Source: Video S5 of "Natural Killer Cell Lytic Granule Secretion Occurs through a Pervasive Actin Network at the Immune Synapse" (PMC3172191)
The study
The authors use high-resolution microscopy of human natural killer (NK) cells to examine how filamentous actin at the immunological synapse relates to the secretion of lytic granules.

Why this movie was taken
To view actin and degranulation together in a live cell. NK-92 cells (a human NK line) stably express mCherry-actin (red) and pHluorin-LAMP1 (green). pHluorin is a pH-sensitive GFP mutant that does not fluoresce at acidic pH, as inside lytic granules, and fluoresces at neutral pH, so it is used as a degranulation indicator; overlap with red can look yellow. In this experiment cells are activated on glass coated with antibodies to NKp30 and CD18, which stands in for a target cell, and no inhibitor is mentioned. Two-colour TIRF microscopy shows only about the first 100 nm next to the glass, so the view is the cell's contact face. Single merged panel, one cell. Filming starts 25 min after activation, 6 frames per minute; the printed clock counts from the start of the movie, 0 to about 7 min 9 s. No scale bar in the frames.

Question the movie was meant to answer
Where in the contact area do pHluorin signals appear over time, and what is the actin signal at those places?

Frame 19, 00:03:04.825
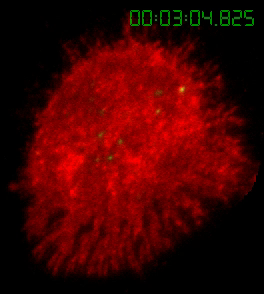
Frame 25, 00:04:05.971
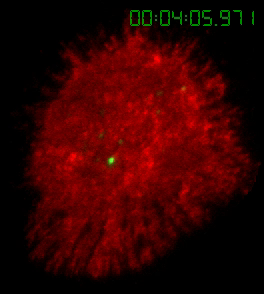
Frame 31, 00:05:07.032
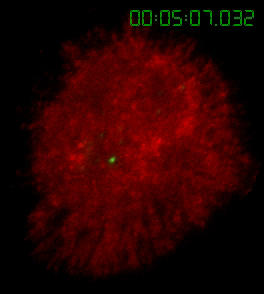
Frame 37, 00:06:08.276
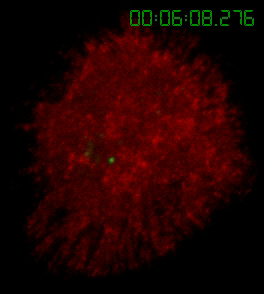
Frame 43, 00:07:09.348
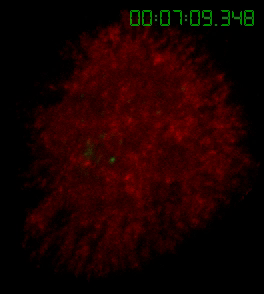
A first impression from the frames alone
After an abrupt degranulation signal, granule LAMP1 stays compact and fixed for almost four minutes. The frames show a pHluorin-LAMP1 spot that is dim at 3:14, very bright at 3:25, and then fixed, compact and slowly fading to the end. A membrane protein free to diffuse after full collapse would be expected to leave a spot this small within seconds. Persistent signal also means most of the visible lumen stays non-acidic. Inference: the granule collapsed incompletely behind a long-lived pore, or a scaffold or actin corral holds the LAMP1. A retained open granule could release cargo slowly or be retrieved whole.

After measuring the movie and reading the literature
Opened killer-cell granule stays as tight patch
In this movie one natural killer cell granule lights up as it apparently opens at the cell surface, and its labelled membrane then stays as a tiny fixed patch for nearly four minutes instead of spreading away, a behaviour already described for these cells.

Natural killer cells kill by opening lytic granules at the synapse. The reporter sits on the inner face of the granule membrane and lights up when the granule meets neutral fluid. If that membrane merged freely with the cell surface, the light should spread within seconds.

What cannot be tested comes first. These files contain no external acid, no FRAP, no cargo reporter and no inhibitor, so an open lumen, slow release, retrieval and an actin corral are all untested.

The observation is right for the one event described. A faint spot appears at frame 17, jumps about 4.6-fold between frames 20 and 21 and is present in 23 of 23 frames to the end, 224 s. Its width does not grow and its position stays within about a pixel of shared drift. Very slow free diffusion would already have spread it by 3.5 pixels in one interval. The apparent narrowing is not contraction, since fading old spots narrow too. Its half-life, 1.57 min, falls within the 1.14-1.91 min of six usable old spots, so the fade, probably bleaching, says nothing about release.

Several measurements limit the claim. Frame 21 has a wider skirt than frame 22, so some reporter may have escaped at once, and clipped dark levels would hide more. The dim prelude lies about two pixels off, which also fits a vesicle approaching the glass. Two other green spots in the same cell lasted a single frame. Of ten old spots, four are followed through all 43 frames and the shortest lasts 14.

Elsewhere, the one granule in Video S3 stays compact for 17 frames, about 8 min, and then vanishes in one step. In Video S4, two of five sites last long, one has only short runs and two are cut off by the end. Persistence is thus common but not universal.

Retention of at least part of the membrane is shown; its cause is not. A partly open granule and a flattened but confined patch remain about equally likely. No actin ring is visible.

The source paper shows this event in Fig. 3C for two frames and another lasting granule in Fig. 3B, without discussing duration in the passages read. Figs 4, S5, S6 and S7 do not measure it. The nearest opened paper refers to prolonged granule transmembrane patches in NK cells and reports lipid order fixed at such sites for 5 min. Reviews describe complete and incomplete granule fusion; the two primary papers could not be opened. This is a real, repeated example of known behaviour; only the numbers for this event are new.

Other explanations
Sealed non-acidic vesicle, or an already neutral vesicle moving down into the TIRF field: the dim prelude and 2 px offset fit an approaching vesicle; the 4.6x step and the red-to-green switch of S3 argue for opening, but S5 has no LysoTracker. 0.15. Most reporter escaped between 10 s frames and a residue stayed: not excluded, since dark levels are clipped and frame 21 has a wider skirt; it is compatible with the main reading and limits it to 'some is retained'. Endocytic recapture at the same site (clathrin-like cluster): not tested, not excluded, same appearance; counted within the patch reading. Artefact (clipping, repeated frames, red bleed-through): clipping only in frames 21-25, no repeats, red at the spot 120 to 123 across the onset. Under 0.03.

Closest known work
Nearest paper opened: PMC8330931 (passages), YTS cells, LAMP1-pHluorin, activating glass, TIRF: increased lipid order is sustained and confined at the degranulation site for 5 min, 'consistent with the previous definition of prolonged granule transmembrane molecule patches in the NK cell synaptic membrane' (its ref. 39). Same reporter type, geometry and time scale; differs in cell line and in measuring lipid order. PMC3494098 (opened): NK granules form fully opened or transient incomplete pores, the latter with minimal release and proposed recycling. PMC3831147 (opened): complete and incomplete fusion, recycling. PMC5835143 (opened): mentions 'ephemeral synaptic granule persistence' in NK cells. PMC4217495 (opened): persistent receptor exocytosis in neurons by reopening pores. Not readable here: PMC3558996, Mace 2012, 'require F-actin for post-degranulation persistence' (title only) and PMC3257049, Liu 2011, 'Two modes of lytic granule fusion' (known from the reviews). Left as new: only the timing and width measured for this one event.

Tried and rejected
Faster fade than old spots as a sign of slow loss: not found. Whole-cell green rise as a sign of dispersal: 53703 to 54593 on a falling baseline, too small and clipped to interpret. Actin corral: in-spot versus ring red 123 vs 123 at frame 21 and 103 vs 110 at frame 22, no ring visible at this resolution, so a corral is neither shown nor excluded. An earlier statement of mine that other S4 sites lasted only 1-4 frames was wrong: one dim site lasts at least 13 frames and two are cut off by the end. Also withdrawn: a 10-15 per cent estimate of the escaped fraction, which clipping makes unsafe.

